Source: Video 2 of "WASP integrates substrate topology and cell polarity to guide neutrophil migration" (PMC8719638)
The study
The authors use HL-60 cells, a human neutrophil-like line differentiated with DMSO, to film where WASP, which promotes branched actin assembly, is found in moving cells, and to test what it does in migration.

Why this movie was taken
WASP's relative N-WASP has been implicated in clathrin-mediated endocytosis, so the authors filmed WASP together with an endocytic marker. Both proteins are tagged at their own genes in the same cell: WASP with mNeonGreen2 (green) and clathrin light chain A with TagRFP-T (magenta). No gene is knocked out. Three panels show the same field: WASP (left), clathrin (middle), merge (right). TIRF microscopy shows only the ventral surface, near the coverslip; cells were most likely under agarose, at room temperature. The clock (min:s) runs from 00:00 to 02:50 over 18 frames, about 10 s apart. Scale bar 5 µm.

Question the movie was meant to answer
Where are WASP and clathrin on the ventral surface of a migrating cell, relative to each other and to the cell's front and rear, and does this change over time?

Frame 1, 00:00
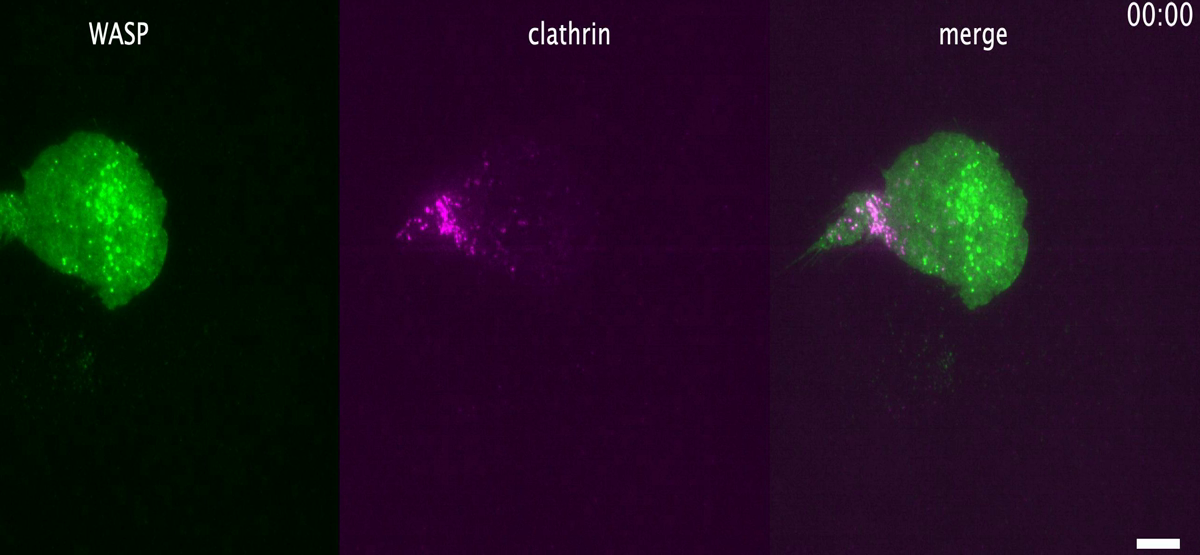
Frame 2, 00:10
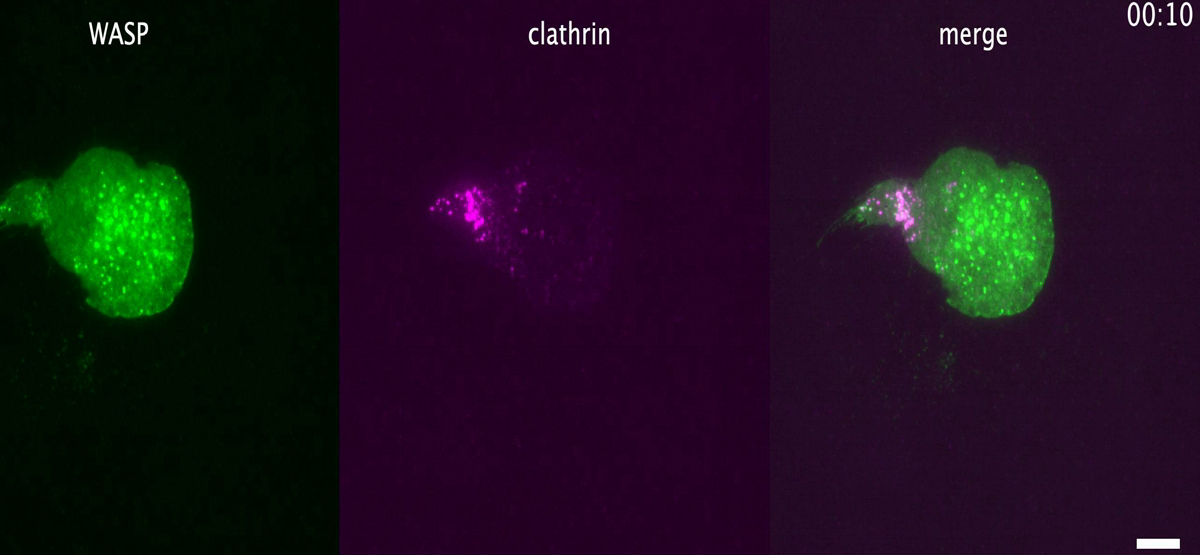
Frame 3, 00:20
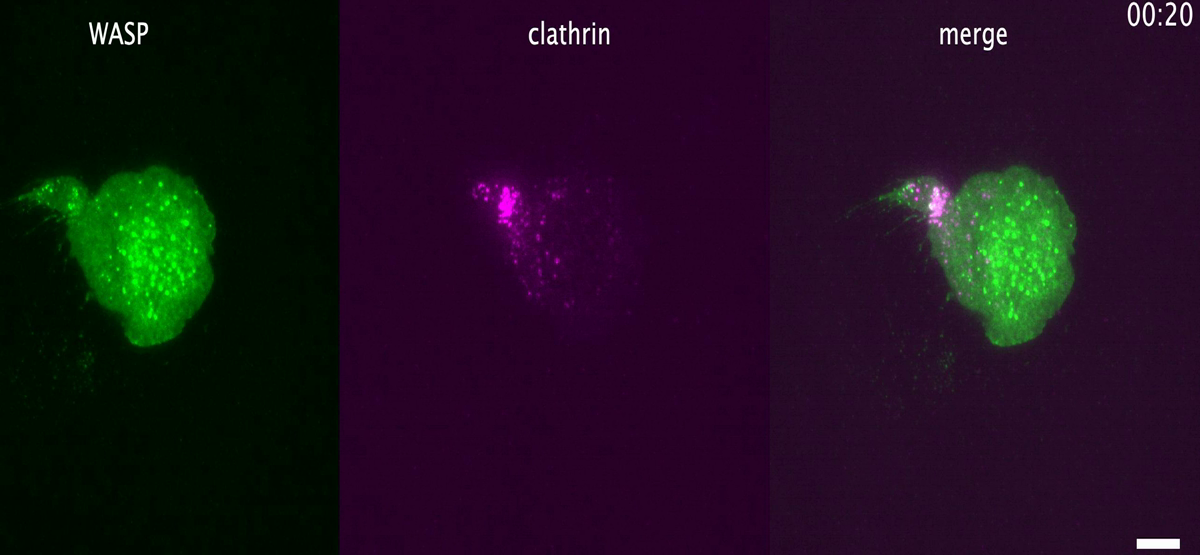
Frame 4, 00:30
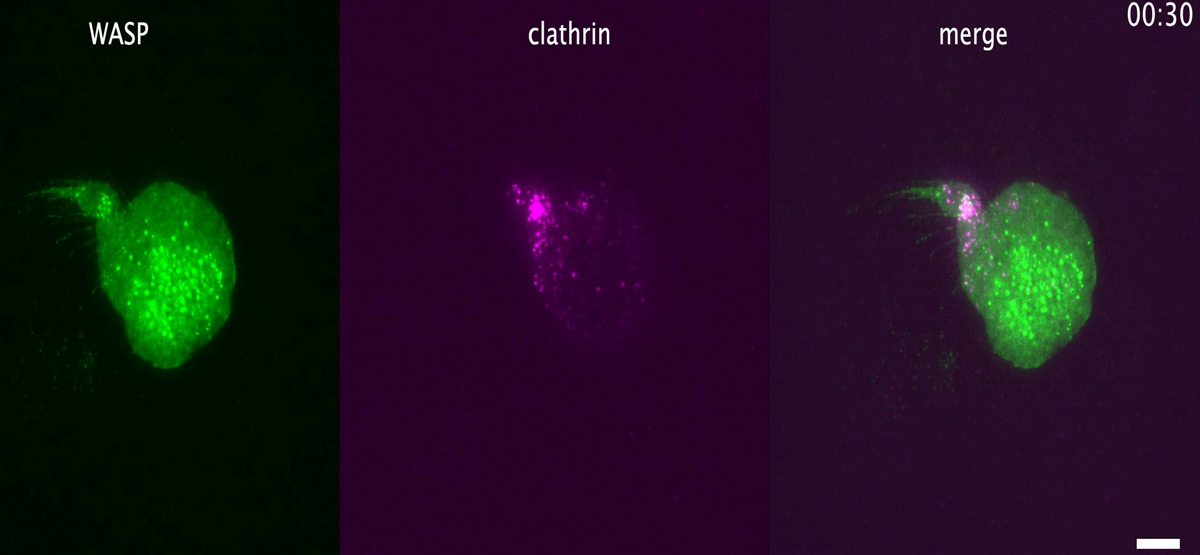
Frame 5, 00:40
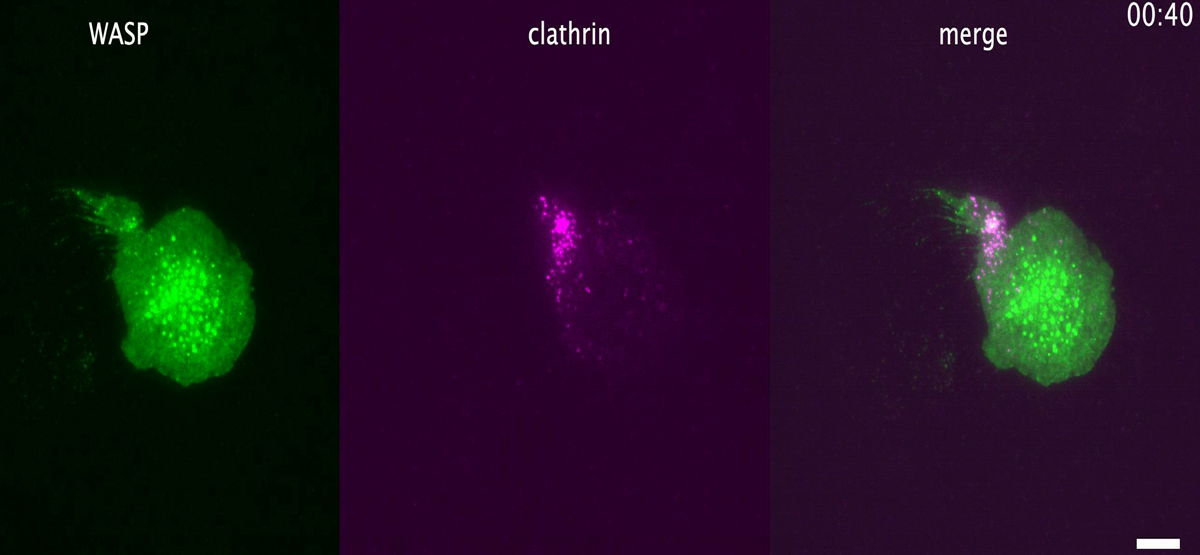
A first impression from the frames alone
Two reference frames in one ventral membrane: WASP puncta keep the substrate's frame, the clathrin cluster keeps the cell's. Seen: about half or more of the front WASP puncta hold their substrate position over 10 s while the body passes over them, whereas the clathrin cluster advances with the neck and nearly keeps its arrangement around 01:50. Known: individual coated pits turn over and need not move as a group. Inference: WASP may be held by substrate contacts or by membrane deformations imposed by the coverslip. The clathrin may be plaque-like, linked to the rear cortex, or partly on endosomal or Golgi-derived membranes that fall within TIRF range in the thin neck, so it may not be a simple field of pits.

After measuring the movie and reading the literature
Front spots stay put; tail spots travel along
In one crawling white-blood-cell-like cell filmed with both proteins, WASP spots under the front stay fixed to the glass while the clathrin cluster in the tail is carried forward, and WASP in the tail is carried too, so the split seems to follow the part of the cell at least as much as the protein.

Untested first: nothing in this movie marks the cortex, adhesions, AP2, endosomes or Golgi, so the cause is inference, and clathrin is filmed in only one cell.

A neutrophil-like cell grips the glass in front and drags a narrow uropod. The first reader proposed that WASP stays with the glass and clathrin with the cell. The motion is real, but dividing it by protein leaves part unexplained.

Under the body, the WASP pattern matches best at zero shift in 13 of 13 pairs while the cell is largely in view. After 10 s, 39% of 1331 detected puncta and 58% of the brightest 533 recur in place, against 12-13% by chance. Debris argues against stage drift. The paper already reports this stationarity and its loss in EDTA.

The clathrin cluster advances 0.19-0.40 µm/s. Of 284 spots, 43% recur when shifted with it, 10% at the old position, 7% by chance. From frame 12 its arrangement lasts 30-40 s; earlier it is near the control within 20 s, and frames 1, 2 and 16 are marginal.

The deciding comparison is within WASP. Tail WASP travels too: in 8 of 8 pairs from frame 8 its displacement matches clathrin's within about 2 px; before that only 3 of 7 pairs match. With the outline suppressed it beats every shifted control in 12 of 13 pairs. Two cells without tagged clathrin agree, V1 and V3 without EDTA, making 3 of 3 cells.

The converse for clathrin is weaker. Far from the cluster, 16% of 256 spots recur on the glass, against 3% at cluster motion and 6% by chance. Near it there is no preference, and a pattern correlation did not confirm the result, with weak peaks near body motion in pairs 3-6.

The best explanation is regional (about 65%): structures are held where the cell touches the glass, while the uropod carries its own. The movie cannot tell coated pits from tethered endosomal or Golgi membranes. Plaques gripping the glass are contradicted for the cluster.

In this one cell WASP and clathrin patterns also overlap in the tail. Bleed-through is not a full account, since equal clathrin contrast gives more green in the tail than in the body, but saturation and shared height leave it open.

The nearest paper I opened is the source. It has front WASP fixed and clathrin rearward; in the passages and figures read (1, S2, S5) I found no clathrin motion or travelling uropod WASP. Since a uropod must move with its cell, this is a modest addition.

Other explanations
1. Protein identity sets the frame (first reader). For: it describes the bulk of each signal, and body clathrin is only weakly substrate-fixed. Against: tail WASP co-moves in 3 of 3 cells. About 20%.
2. Tail clathrin is partly endosomal or Golgi-derived. For: dense, partly saturated compact core; reshuffling within 20 s before frame 12. Against a freely moving pool: arrangement kept 30-40 s from frame 12. Needs AP2, endosome and TGN markers; not runnable. About 35% for a substantial share; compatible with the regional explanation.
3. Plaques gripping the glass: contradicted for the cluster, which travels over the glass. A plaque-like lattice not gripping the glass is untested. About 10%.
4. Spots individually fixed and replaced ahead: at 10 s, 10% at the substrate position (chance 7%) against 43% moving. Under 5% for the cluster. Faster turnover within 10 s cannot be resolved.
5. Bleed-through explains tail WASP in V2. Against: at matched clathrin contrast 30-50, green contrast is 9.6 (121 cluster spots) against 3.6 (62 body spots), and tail WASP co-moves in two cells without tagged clathrin. For: 17-31% of brighter cluster spots are display-saturated, and green rises with clathrin amplitude in the cluster (r 0.28). About 15% for the V2 overlap; it cannot explain V1 or V3.
6. Drift, outline or saturation artefact: drift excluded by debris within its weak correlations; outline suppressed in V1 and V2. Under 5%.

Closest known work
Nearest opened: PMC8719638 (the source; passages and three figures). Same: front WASP fixed to the glass, clathrin at the rear. Left as new: the motion of the clathrin cluster (1 cell) and a uropod WASP pool that travels with the tail (3 cells).
PMC2731173 (opened by passages): coated pits and long-lived plaques on adherent surfaces of cultured cells; no travelling uropod in those passages.
Not opened, search abstracts only: PMC5511353 (N-WASP and Arp2/3 regulate clathrin plaques); PMC13503823 (endo-lysosomes accumulate at the T-cell uropod); PMC2671458 (flotillins accumulate in the neutrophil uropod); PMC11802916 (lamellar actin in front, cortical actin at the rear in Drosophila macrophages).

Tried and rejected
Tests the claim needs that could not be run: AP2, endosome, TGN, membrane and integrin markers; faster dual-colour imaging; a second cell with clathrin; an unsaturated raw file.
Measurements against or not supporting my reading: body-clathrin pattern peaks were scattered (r 0.12-0.30), near zero in 1 of 15 pairs and near body motion in pairs 3-6; near-cluster clathrin shows no preference; tail WASP in frame 3 fails its control, and in frames 1, 2, 3 and 7 its free peak does not match clathrin's; clathrin in frames 1, 2, 16 is marginal and in frame 17 fails; V1 tail at 3 s has some substrate correlation (0.25 against null 0.19), as shifts are small.
Redone: the first spot comparison had unequal search windows favouring cell motion, redone; the first V1 tail correlation wandered at 9 and 15 s, redone in a check.
V3 +EDTA was not used as support: body correlation is weak (r 0.30, median shift (4,-6)), the cell hardly moves, and the tail is at (0,0) with r 0.81.
Nine literature searches gave no report of clathrin motion in a neutrophil uropod in the titles and abstracts returned.

